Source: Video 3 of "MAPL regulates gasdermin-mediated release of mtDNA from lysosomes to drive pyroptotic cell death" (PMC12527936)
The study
The authors use adenovirus to make cultured human cells produce extra MAPL, a SUMO ligase of the mitochondrial outer membrane already linked to cell survival, and use genetic screening and microscopy to ask how it acts on the cell.

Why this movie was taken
It is one of several live recordings made to follow mitochondrial DNA and its surroundings in living cells. It shows a small region of a U2OS cell (the U2OSneo line, stably carrying an empty vector) after 24 h of MAPL expression. Green is PicoGreen, which stains DNA; magenta is fluorescent dextran, taken up by the cell and chased to label lysosomes; blue is MitoTracker, which labels mitochondria. Single merged panel, spinning-disk confocal, 100x oil objective, 37 °C. The printed clock (min:s) runs from 00:00 to 01:01 over 42 frames, about 1.5 s apart. The frame is 86 by 80 pixels; no scale is given.

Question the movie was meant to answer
How do the DNA signal, the mitochondria and the lysosomes move and sit relative to one another over about a minute?

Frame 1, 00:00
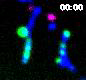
Mitochondria carry their own DNA, packed with proteins such as TFAM into nucleoids that normally sit in the matrix, spaced along the tubule as small spots near the resolution limit. Two membranes keep that DNA from cytosolic sensors, and lysosomes can receive mitochondrial material through mitophagy or mitochondria-derived vesicles. MAPL, a SUMO ligase of the outer membrane, has been linked in other work to fission and vesicle formation. After 24 h of extra MAPL, the movie asks whether DNA stays inside mitochondria and whether lysosomes meet it.

Already, DNA is unevenly packaged here. In one mitochondrion, PicoGreen fills a long stretch of the tubule while the rest has little, and a large, round DNA body bulges from its side, overlapping MitoTracker only on the face toward the tubule. The neighbouring mitochondrion carries a more usual row of four small nucleoids, one at its tip, two weaker ones along its shaft and one protruding from its flank. The protruding DNA may be leaving the organelle, or may be an enlarged nucleoid in a swollen, poorly MitoTracker-stained part of it; one image cannot tell, and organelle movement between channel exposures could shift the overlap. The bright dextran-loaded lysosome lies beside a small mitochondrial profile, and a fainter one near the DNA-poor end of the first mitochondrion; neither touches DNA.

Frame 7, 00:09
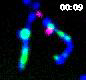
A lysosome and a DNA-bearing mitochondrial tip have come together. The tip swings toward the bright lysosome and its companion mitochondrial profile while the lysosome moves to meet it, probably driven by microtubule motors. They touch by 00:04 and overlap at 00:06-00:07, but by 00:09 the dextran again lies beside the DNA, still in contact. This looks like docking rather than engulfment: the PicoGreen spot persists, and overlap at this resolution cannot show that DNA entered the lysosome. The companion profile now abuts the tip, which could be fusion or just apposition, while the mitochondrion bends into an arc with its other DNA spots carried along.

The large DNA body now overlaps MitoTracker throughout, with MitoTracker also on its outer side, which favours a nucleoid inside a swollen mitochondrion over escaped DNA. The neighbour's flank nucleoid, which protruded at 00:00, overlaps MitoTracker in most frames since, so its protrusion was weak evidence of release.

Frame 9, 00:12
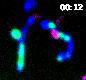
The large DNA body behaves as a mobile side bulge of the mitochondrion. It swings out of line with the tubule within about 1.5 s, then stays beside it, apparently joined at its base. At 00:10 it looks like bare DNA, but PicoGreen in the adjoining tubule is offset the same way, as expected if the organelle moved between channel exposures. By 00:12 MitoTracker again covers the body in its new place, so mitochondrial material moved with the DNA. This supports an enlarged nucleoid in a swollen side compartment over release, though it cannot show that both membranes are intact. Some of the full overlap at 00:09 may have been the body lying over the tubule.

The bright lysosome leaves the tip DNA and slides along the other mitochondrion to touch the next DNA spot. Both spots persist, which fits brief, shifting contacts better than engulfment. A fainter dextran-positive compartment appears near the tip, perhaps having moved into focus.

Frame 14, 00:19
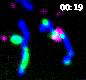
The bright lysosome goes from touching the arc's DNA to lying across it, and a second dextran-loaded compartment then joins it. Dextran and PicoGreen overlap by 00:15-00:16, and at 00:18 the lysosome sits between two DNA spots, overlapping both edges. At 00:19 both the dextran-positive area and its total dextran signal double within 1.5 s, on both sides of the tubule. A lysosome that only spread or wrapped around the tubule would keep its total, so a second lysosome of similar content probably moved into focus and docked here. A blurred PicoGreen signal appears with it, off the tubule's axis, so it may have arrived carrying DNA. The arc's own PicoGreen spots persist, which gives no evidence that they were taken up. The arc partly straightens, and its tip and the companion profile keep moving together, favouring a physical link.

The large DNA body keeps its place along the other tubule and its MitoTracker overlap while that tubule bends, supporting attachment. A dimmer lysosome nears its outer face without clearly touching. The tubule's DNA-poor end separates from the mitochondrial profile beyond it at 00:15-00:16, through fission or simple loss of contact; no DNA visibly leaves there.

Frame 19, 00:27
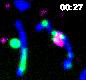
The lysosomal cluster on the arc now carries a DNA signal of its own. By 00:22 it slides along the arc away from one nucleoid, which stays with the mitochondrion, but still overlaps the next. A third PicoGreen spot, resolved from both nucleoids by 00:21, sits inside the dextran off the tubule axis and moves with it through 00:27, when the cluster again touches the released nucleoid. This spot is nearly as bright as the nucleoids beside it, whereas the bright lysosome showed almost no PicoGreen at 00:00-00:03, so spillover from dextran cannot explain it. It could be mitochondrial DNA taken up earlier or DNA held against the lysosome's surface. Since it came with the extra dextran at 00:19 while the arc's nucleoids stayed in place, the newly docked lysosome probably brought it; no uptake event is visible. The dextran area moves as one elongated unit, fitting two attached lysosomes.

The large DNA body rounds from an oval while following its tubule's movements, so it behaves as if still tethered; the rounding may be simple turning. The dim lysosome stays close to its outer face without sustained overlap. The arc's companion now forms an arm beyond the tip DNA, strengthening the case for continuity.

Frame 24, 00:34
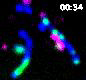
The lysosomal cluster now parts from the mitochondrion's DNA while keeping a DNA signal of its own. As the arc straightens, the cluster stretches alongside it, and by 00:33-00:34 both neighbouring nucleoids lie largely clear of dextran, still in the tubule. The PicoGreen stays with the far lobe; at 00:34 the near lobe is just as bright in dextran but has less than half the PicoGreen. That argues strongly against spillover and for DNA inside or stuck to the far lysosome, acquired before it docked at 00:19; no transfer is visible. Its PicoGreen begins to weaken at 00:34 while the nucleoids stay bright, which could be defocus, loss of dye binding in the acidic lumen, or breakdown of the DNA. The near lobe, free of DNA, is probably the original bright lysosome.

The large DNA body shrinks and dims from about 00:31, mostly by 00:34, as its tubule curls around it. The DNA-filled stretch stays bright, so general bleaching is unlikely. The body keeps its MitoTracker and its place against the tubule, and no DNA appears outside or in the separate dim lysosome. It has probably tilted or drifted out of focus, though compaction or DNA loss remains possible.

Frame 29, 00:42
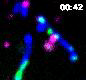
The lysosomal pair pivots around a mitochondrial contact instead of leaving. The near lysosome stays against a nucleoid in the arc, while from 00:39 the far one swings away from the tubule, as expected if one is tethered and the other pulled by motors or drifting. By 00:42 the far lysosome is broader, weaker in dextran and still PicoGreen-positive, clear of mitochondria, so its DNA travels with it, although the signal has fallen to about half its strength at 00:27. Another dextran-bright lysosome, now on the mitochondrion beyond the arc's tip, has almost no PicoGreen, which again argues against spillover and shows that not every lysosome carries DNA. At the arc's tip, the faint lysosome now overlaps the edge of the DNA.

The nucleoid nearer the tip keeps only about half the MitoTracker of its neighbours. It may lie in a depolarised or thin segment, or be leaving; it holds its place in the row, so release is unproven.

The large DNA body fades almost completely, but PicoGreen and MitoTracker partly recover at 00:39 and then fade together. That favours the compartment moving out of focus over selective DNA loss.

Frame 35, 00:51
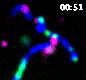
The mitochondrion moves away from the large DNA body as its DNA-poor end swings toward the lysosomes. The tubule bends from 00:46 and springs across by 00:49, its tip meeting the point where the two lysosomes join, probably by motor pulling or along an ER tether. Meanwhile PicoGreen returns beside the tubule, blurred, and by 00:49 a clear gap separates it from the mitochondrion. It was all but invisible at 00:42-00:43 and reappears a short distance away, so this is probably, not certainly, the same body. Its return supports loss of focus over DNA destruction, but the gap weakens the idea of a firm tether: it may have budded off, been released, or remain joined by an unseen neck. Faint MitoTracker lies with it at 00:49-00:51, favouring some mitochondrial membrane or matrix around the DNA. It touches no lysosome.

The lysosomal pair now bridges two mitochondria, the near one still against the arc's nucleoid. The far one looks paler or greyer at 00:46 because its dextran drops while its PicoGreen holds, so its DNA signal is persistent. By 00:48 a notch in the dextran divides the two, fitting docked but separate lysosomes. The MitoTracker-poor nucleoid stays in line between two mitochondrial segments, which argues against release. The faint lysosome at the tip overlaps the DNA, then lies beside it.

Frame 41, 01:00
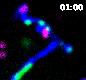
The two docked lysosomes separate. At 00:52 the far one has pulled off, with the DNA-poor mitochondrial tip lying where they had joined, and by 00:54 it is well clear and departing, probably on motors. Elsewhere, mitochondria drive lysosomes apart through Mid51, Fis1 and Rab7 (PMC9437119), so the tip's contact may have helped; the movie shows only the order of events. The leaving lysosome still has clear PicoGreen at 00:52-00:54, away from mitochondria, while the one left behind has very little, so DNA in or on it is well supported; the signal weakens by 00:55. The near lysosome moves along with its nucleoid from 00:57, as if tethered. It leaves the DNA-poor tubule, which straightens to meet the arc by 01:00.

The MitoTracker-poor nucleoid regains overlap from 00:54, so it was probably never released. The arc's companion stays joined to it as a side lobe. Beyond the tip, the arc is separated from the curved mitochondrion that carries another lysosome until 00:57, then bridged to it by MitoTracker from 00:58, through fusion or close contact.

The large DNA body stays apart from the tubule and lysosomes. Faint MitoTracker stays with it from 00:52 to 00:57 and fades with its PicoGreen at 00:58, as expected if a mitochondrial compartment moves through focus, though enclosure is unproven.

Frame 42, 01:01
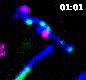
The DNA-poor mitochondrial end pulls back from the arc, so their meeting at 01:00 was a brief contact rather than a fusion. Within about 1.5 s a clear gap opens, and the boundary of the DNA-filled stretch shifts back along the same axis. The tubule therefore probably slid as a unit, by motor pulling or release of tension, without its tip dividing or shedding DNA.

The arc's nucleoids stay in line, and MitoTracker runs more clearly along the tubule between them. The near lysosome remains against its nucleoid but overlaps it less, with no obvious PicoGreen in its dextran, so this long contact ends without visible uptake. The large DNA body is almost gone from view, within its earlier focus-dependent flicker; its fate stays open.

Over the minute, most DNA travels with mitochondria while lysosomes dock, slide and leave. DNA release or transfer is never directly seen; the detached body and the departed pale lysosome remain the best candidates.

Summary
Mitochondria hold their DNA in nucleoids, while motors and contacts with other organelles bend and reposition tubules and lysosomes. In this MAPL-expressing cell, most PicoGreen signal travelled with MitoTracker. One tubule carried a long DNA-filled stretch and a large DNA body at its side; its neighbour carried a row of smaller nucleoids. From 00:04 a bright lysosome without DNA signal touched the neighbour's tip nucleoid, slid along the row by 00:12 and overlapped other nucleoids from about 00:15. At 00:19 the dextran signal there doubled as a second lysosome apparently docked, bringing its own DNA signal, which stayed with it off the tubule axis. The pair pivoted around a nucleoid, and the DNA-poor tubule end swung across to their junction at 00:46-00:49. At 00:52-00:54 the DNA-positive lysosome separated and left; the other kept its place beside a nucleoid to 01:01. The large body followed its tubule, faded and returned with focus, and was clearly separated by 00:49-00:51, with faint MitoTracker still on it until 00:57. At 00:58 the neighbour's tip became bridged to another mitochondrion.

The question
The movie answers the question partly. It shows clearly that most DNA stays in mitochondria and moves with them (00:00, 00:12, 00:34, 01:01), and that lysosomes repeatedly meet nucleoid-bearing sites, sliding, overlapping and pivoting rather than simply engulfing them (00:04-00:51). It also shows well that one lysosome carries DNA while others beside it do not (00:21-00:54). It shows less clearly that DNA leaves: the large body separates from its tubule by 00:51, but without a lysosome touching it and with MitoTracker retained. No frame captures DNA crossing a membrane or entering a lysosome. Movement between exposures, focus changes and limited resolution blur containment, and without a control cell this recording cannot attribute these behaviours to MAPL.

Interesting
First, DNA is concentrated in a long stretch and a large body, while half of the same tubule is DNA-poor. Nucleoids enlarge and cluster in cells with faulty fission (PMC8610998), and swollen mitochondria holding many nucleoids also occur in untreated A549 cells (PMC7993880). MAPL overexpression promotes Drp1-dependent fission in disc cells (PMC12343876), so failed fission would not be its expected effect. The uneven distribution is fairly certain; its cause is not. TFAM labelling, membrane markers, correlative electron microscopy and ligase-dead MAPL would test it.

Second, the DNA-free lysosome stays near a nucleoid from about 00:34 while its partner leaves just after a mitochondrial tip reaches their junction. Mitochondria can drive lysosomes apart in other cells (PMC9437119). I am moderately confident of the persistent contact; a role for the tip, or a preference for DNA, could be chance. Randomised position analysis and perturbing Fis1 or RAB7-dependent contacts would help.

Third, the departing lysosome probably carries DNA acquired before it docked, in line with the endosomal removal of damaged mitochondrial DNA described elsewhere (PMC9640553). My confidence is moderate to high that DNA is in or on it, because equally dextran-bright lysosomes nearby lack PicoGreen, but low that the DNA came from these mitochondria. Three-dimensional imaging, mitochondrial DNA depletion and blocking lysosomal DNase II would distinguish cargo from surface contact and show whether its fading signal reflects degradation.

